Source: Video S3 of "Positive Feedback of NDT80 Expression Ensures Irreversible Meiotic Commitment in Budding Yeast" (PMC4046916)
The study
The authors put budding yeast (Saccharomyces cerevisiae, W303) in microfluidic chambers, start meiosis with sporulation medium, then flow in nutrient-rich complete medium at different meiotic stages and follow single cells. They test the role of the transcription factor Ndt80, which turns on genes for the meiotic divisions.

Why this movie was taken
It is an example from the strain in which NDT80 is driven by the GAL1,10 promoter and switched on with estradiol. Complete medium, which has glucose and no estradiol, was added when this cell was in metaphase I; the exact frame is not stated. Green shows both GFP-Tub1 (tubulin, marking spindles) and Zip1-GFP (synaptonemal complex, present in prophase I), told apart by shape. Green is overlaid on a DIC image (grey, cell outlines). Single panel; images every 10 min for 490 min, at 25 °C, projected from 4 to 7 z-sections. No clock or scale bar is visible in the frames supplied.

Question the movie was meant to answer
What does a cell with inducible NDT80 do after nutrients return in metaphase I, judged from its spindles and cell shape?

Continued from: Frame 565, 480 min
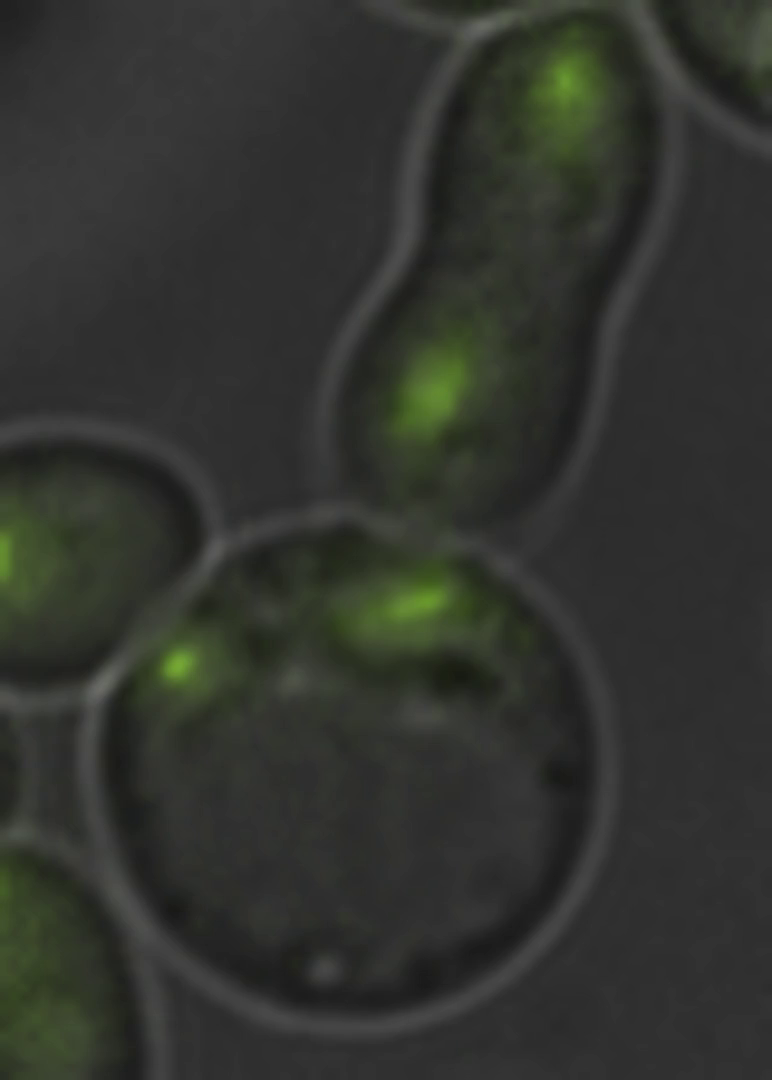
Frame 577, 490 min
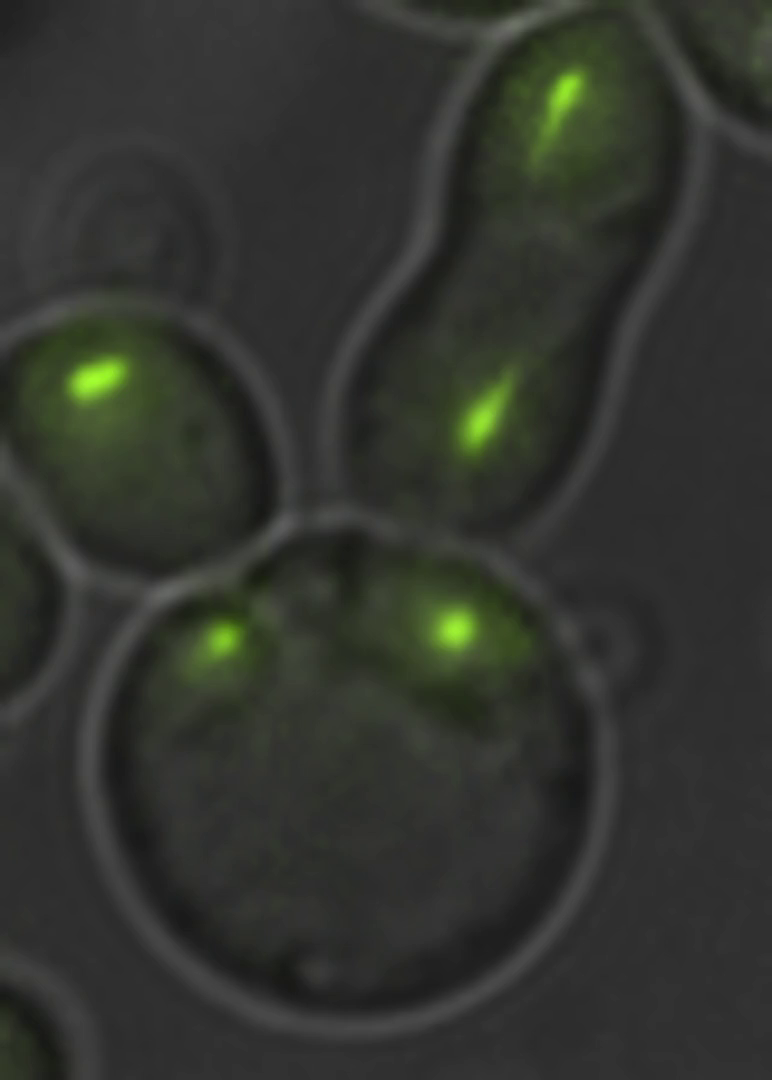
The cell has settled into the state after division, with four separate microtubule arrays, two in the mother and two in the bud, and may be starting a second bud. In the bud, each GFP-Tub1 array is now a bright focus tapering into a thin tail, and the two tails point toward each other. That fits microtubules growing from single spindle poles, as in vegetative G1, better than bipolar spindles. The mother's bar near the neck now appears as a round spot, so the early new spindle I considered at 480 min is not supported, though a spindle seen end-on is possible. Sharper focus probably explains some of the added brightness.

A faint small ring beside the mother's cortex, away from the first bud, could be an out-of-focus new bud. If so, the mother has probably re-entered the mitotic cycle with two nuclei. No spores are visible, so this cell completed meiosis I, then returned to budding with its meiosis II spindles already built.

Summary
Ndt80 activates the genes that take starved yeast out of prophase I and through both divisions; here its synthesis depends on estradiol. The cell stayed in prophase I for about 90 min, with a strong GFP haze that was probably Zip1-GFP around a microtubule array on unseparated poles. The nuclear signal fell by about half at 102 min, and a metaphase I spindle was likely by 153 min. Anaphase I stretched that spindle across the cell at 163 min, and two bipolar meiosis II spindles were clear by 225 min. Those spindles then failed to enter anaphase for over three hours, probably because Ndt80 products ran low. They became stretched from 265 min, one to about 1.7 times its length, but shortened again at 337 min, just before budding. A slight bulge at 347 min became a bud by 357 min and grew at its tip. One spindle entered the neck at 429 min and lay wholly in the bud by 439 min. Both were in anaphase by 449 min and disassembled by 470 min. At 490 min four microtubule arrays, so probably four nuclei, were shared equally between mother and bud, and a second bud was possibly starting.

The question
After nutrients return, this cell finishes meiosis I and builds two meiosis II spindles, but then buds instead of forming spores. Frames at 163, 225, 357, 449 and 490 min show this. The movie answers clearly for this cell's fate: it was not irreversibly committed to meiosis in metaphase I. It answers only partly for cause. The addition frame is not marked, the Zip1/tubulin ambiguity blurs entry into metaphase I, and one cell gives no frequency. A companion movie of a committed cell shows the contrast, with about an hour of metaphase II followed by full anaphase II. Without an Ndt80 readout, though, this movie cannot show that lost Ndt80 synthesis, perhaps including lost self-activation, caused the return to budding.

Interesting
1. The two spindles persist from about 225 to 439 min and through bud emergence, stretching and then shortening again before the bud appears. The cell may have restarted G1-type budding without dismantling metaphase, separating the budding and spindle cycles. Persistence and shortening are fairly certain; the mechanism is not. Imaging Clb2, securin and a replication marker would show whether DNA was copied again.

2. The mother's spindle elongates with neither pole in the bud, yet disassembles by 459 min. In vegetative yeast the spindle position checkpoint would delay exit. In binucleate zygotes, one pole entering the bud activates the mitotic exit network for both nuclei, while anaphase onset stays separate in each (PMC6602339). The same rules would fit here, but are untested for meiosis II spindles; follow Tem1, Cdc14 release and *bub2* or *lte1* mutants.

3. The bud receives both poles of one spindle, so it may inherit both products of one meiosis II nucleus, with the mother keeping the other pair. Pole positions are clear, chromosome content is not. Labelled centromeres and a histone marker, then genotyping of separated mother and bud, would test it.

